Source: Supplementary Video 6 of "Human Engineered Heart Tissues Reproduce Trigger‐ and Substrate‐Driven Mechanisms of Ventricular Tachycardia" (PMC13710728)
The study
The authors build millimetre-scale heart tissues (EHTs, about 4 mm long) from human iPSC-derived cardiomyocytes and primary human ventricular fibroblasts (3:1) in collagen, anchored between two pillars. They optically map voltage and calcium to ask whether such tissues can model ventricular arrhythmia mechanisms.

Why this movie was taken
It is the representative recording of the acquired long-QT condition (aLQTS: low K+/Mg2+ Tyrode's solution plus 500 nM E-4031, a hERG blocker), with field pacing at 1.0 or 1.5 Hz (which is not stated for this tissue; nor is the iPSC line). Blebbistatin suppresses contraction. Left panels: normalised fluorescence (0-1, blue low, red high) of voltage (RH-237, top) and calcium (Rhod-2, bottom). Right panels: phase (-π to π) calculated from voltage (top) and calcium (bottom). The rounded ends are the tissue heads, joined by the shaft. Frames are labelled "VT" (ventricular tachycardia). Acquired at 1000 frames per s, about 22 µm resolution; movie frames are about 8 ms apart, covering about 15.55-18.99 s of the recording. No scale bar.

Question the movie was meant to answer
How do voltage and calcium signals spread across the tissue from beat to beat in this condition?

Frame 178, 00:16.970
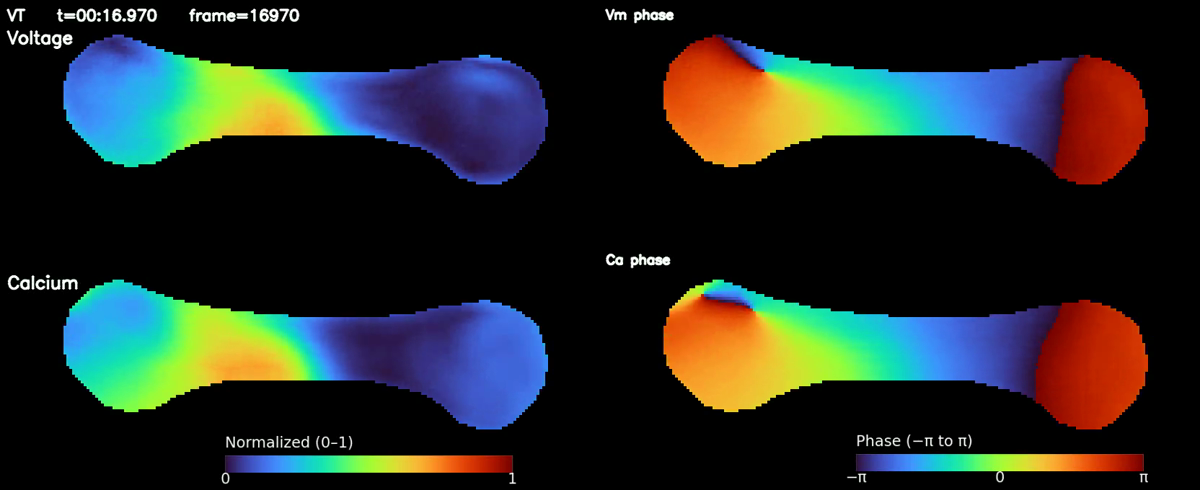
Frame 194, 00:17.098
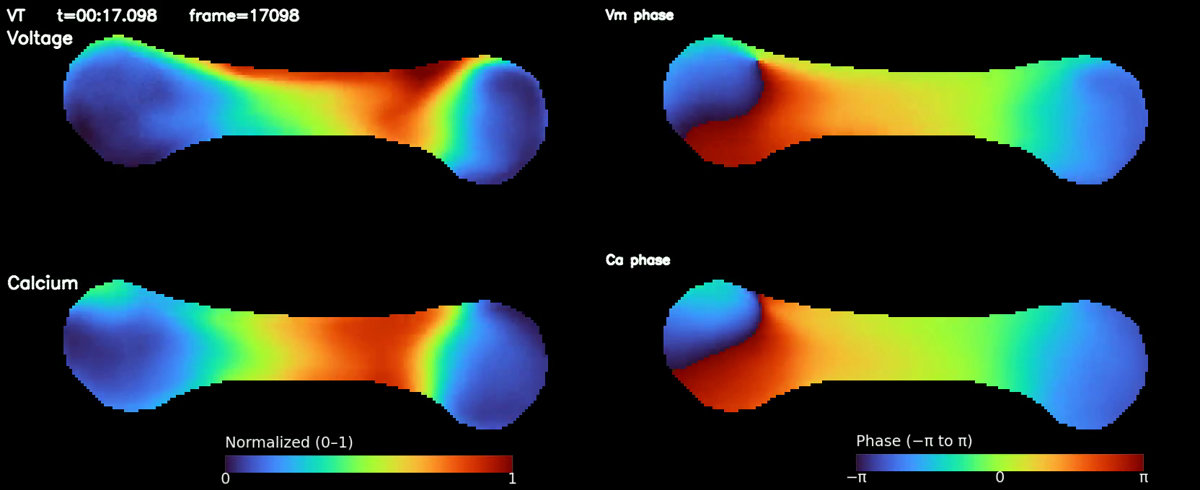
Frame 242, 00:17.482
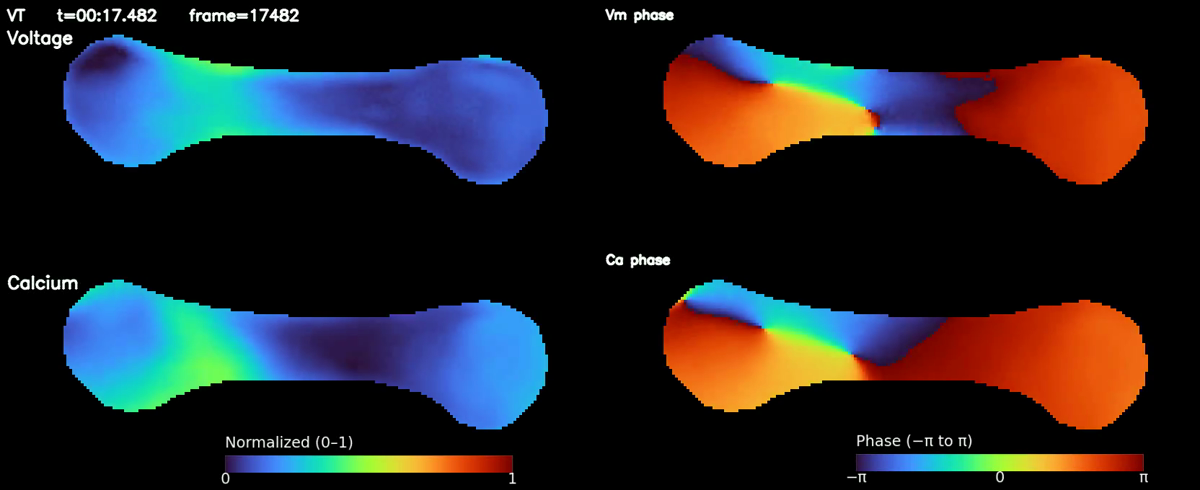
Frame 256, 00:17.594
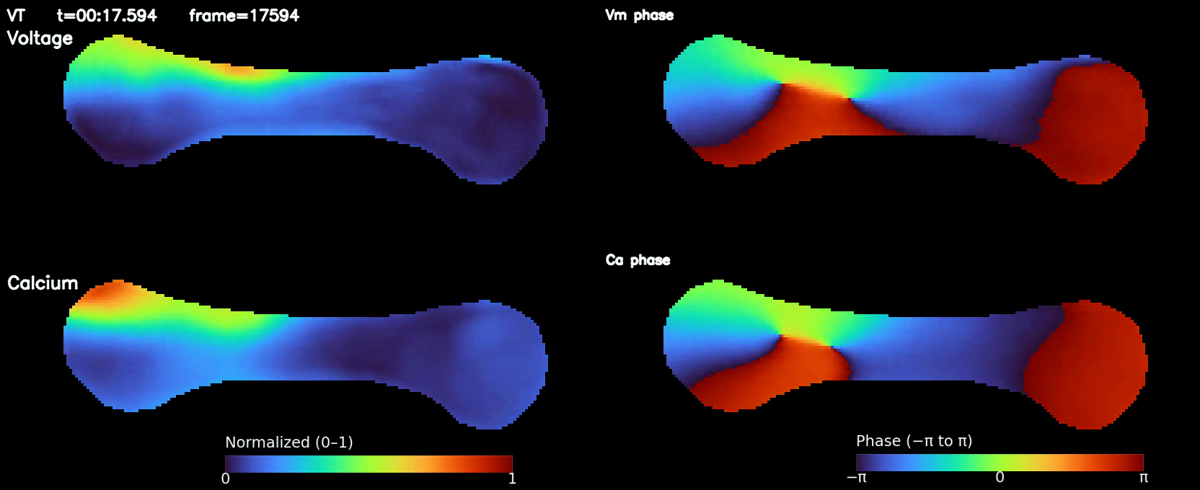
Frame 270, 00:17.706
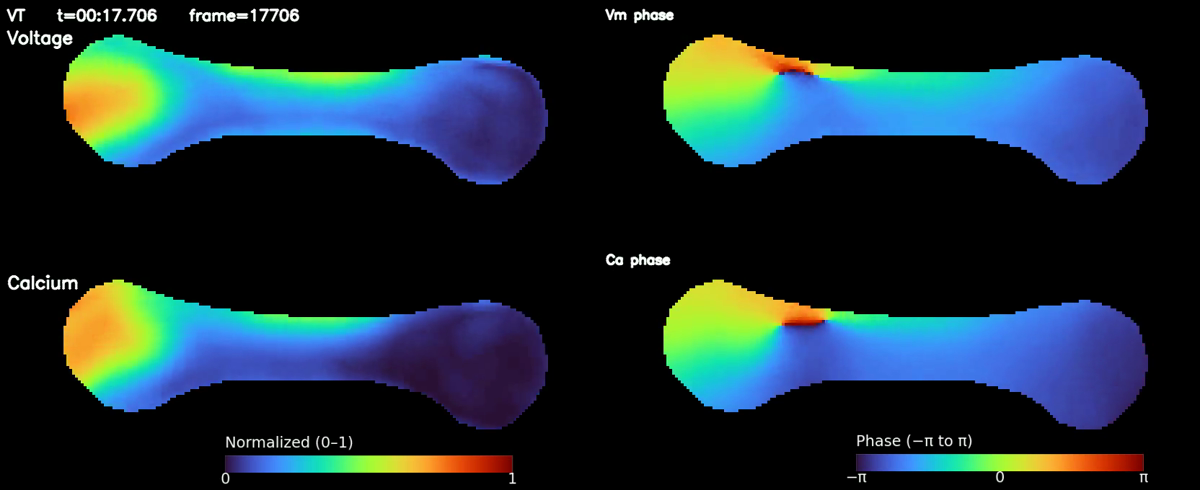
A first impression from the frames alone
An accelerating one-way rhythm blocks at the shaft mouth, forms a figure-of-eight and becomes a single circuit. Seen: from about 16.83 s the phase contours converge at the origin-side shoulder in most beats while waves still cross the shaft. The origin's cycle shortens from about 530 to 475 ms. At 17.42-17.48 s the weakened fourth beat stalls at the shaft mouth. A second convergence of opposite rotation appears there in both voltage and calcium, and the wave turns back to re-excite its own head by 17.59 s. By 17.81 s only one convergence remains and the shaft is excited. Inference: the pivot existed before the block, so a nearly closed circuit or a focus beside a functional corner may have become sustained reentry once the shaft stopped draining the wave. This catches onset, wavebreak and simplification within one second in a roughly 4 mm human tissue.

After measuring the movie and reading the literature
Racing heart-tissue beat turns back on itself
In one lab-grown human heart tissue made arrhythmia-prone by a drug and low potassium and magnesium, the rhythm sped up until one beat failed in the narrow shaft and activity turned back into the end it came from, for about one to two turns before dying out.

What could not be tested comes first: no stimulation, cutting or unsmoothed data are available, so the cause of the block and capture of the origin remain inference. Everything below is one event in one tissue.

The clip starts with a fast rhythm from the top-left corner. Each wave sweeps down the left head, curls through the neck and enters the shaft. Intervals shorten from 536 to 416 ms in voltage; calcium shortens overall but not at every beat.

The fourth beat fails. The mid-shaft is silent from 16.97 to 17.78 s and the shaft-mouth peak falls to 0.46. At about 17.44 s a second phase singularity of opposite sign joins the shoulder one, in voltage and calcium, and the pair lasts about 0.25 s. Activity moves up between them and splits. The origin had led the shoulder in 64 of 64 comparisons in beats 1-4; the shoulder leads in 13 of 16 in beat 5 and 16 of 16 in beat 6. The right branch re-excites the shaft along its upper side, the branches merge, and one weakened pass enters the left head before the last singularity goes by 18.06-18.10 s.

So the observation holds, although 'most beats' is too strong for the early pivot: recomputed phase shows it in the one beat before block. The interpretation holds in part. A focal rhythm that turns reentrant fits the order of activation. Sustained reentry does not fit, and the idea of the shaft 'draining' the wave is untested. A nearly closed circuit before block is not established: the detour fills nearly the whole cycle in beat 4 at the very edge (8 of 8 readings) but at only 2 of 16 deeper ones, where it is otherwise about half. Phase maps can place false singularities beside functional block, and core amplitude is low. Gradient-driven re-excitation, known in rabbit aLQTS hearts, remains a live rival.

The same code finds nothing in the control and opposite-sign pairs in a second aLQTS tissue, but there a pair, not a lone pivot, comes first.

The source paper reports this event from this recording: acceleration, slowing, wavebreak, two rotors at the left neck, re-rotation and merging. Its Fig. 4 could not be opened; Supplementary Figs 7 and 8 show other recordings. E-4031-driven spiral re-entry in human 3D tissue was published in 2017. What is left is a small refinement of timing.

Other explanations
1. Electrotonic or gradient-driven re-excitation near the shoulder, not a conducted loop (about 15%). For: rabbit aLQTS work shows ectopic beats triggered at steep voltage gradients (PMC10064840); here top-edge activity at 17.50-17.53 s is nearly simultaneous in voltage. Against: calcium shows a band moving up from the lower mouth at 17.39-17.51 s, then left, and beat 6 runs clearly from shaft to origin (17.84 to 17.94 s). Not excluded.
2. The focus fires by itself near 17.55 s and only coincides (about 10%). For: intervals were already shortening. Against: order reversed in two successive beats.
3. Hidden head reentry from the start (about 7%). For: a weak leftward calcium bump just before beat 4; top-edge cycle fraction near 1 in beat 4. Against: origin first in 64 of 64; deeper fractions about half.
4. False singularities from a line of block (about 3% for the whole pattern, but a serious rival for the lone pivot). For: known failing of phase maps (PMC13705599), low amplitude. Against, for the pair: two channels, two recomputed phases, larger rings, zero in control, and reversal seen without phase.
5. An EAD at the shoulder as trigger: the paper finds EADs near rotor sites; no local focal spread seen here, but not tested for.

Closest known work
PMC13710728 (source; opened): nearest, reports the same event, paired PS and merging. Left over: reversal of origin-shoulder order at block and the lone early pivot, one event each.
PMC5715012 (opened at passages): E-4031-treated 3D human iPSC cardiac sheets go from one-way conduction to spiral re-entry; measured by contraction motion and field potential, not voltage/calcium.
PMC10064840 (opened at passages): rabbit aLQTS mapping; ectopic beats from steep voltage gradients, with unidirectional block; whole heart, does not study later reentry.
PMC13705599 (opened at passages): functional block gives false phase singularities.
PMC10604593 (opened at passages): review of tissue reentry models; passages read did not describe this.
Abstract openings only: PMC10411729 (canine TdP, focal and reentrant), PMC5874259 and PMC3904970 (source-sink mismatch), PMC7070090 (circulating waves in iPSC rings).

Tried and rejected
Duplicate or spliced frames: none. Reliance on the movie's phase panels: recomputed two ways. Small-ring artefact: rings of 2-6 samples. False-positive rate: zero in control. Steadily closing detour as a general measure: narrowed, 18 of 24 readings rise at every beat and only 10 of 24 approach a full cycle in beat 4. My earlier reading that Video 8 also starts with a lone singularity: wrong, a pair comes first; its frames show curved fronts at the right head at that time. Top-edge voltage flicker at 17.37-17.53 s: set aside as evidence. Weak leftward bump before beat 4 as reentry: too weak. Sustained reentry: ends by 18.10 s. Stimulus capture: not testable, timing not marked.

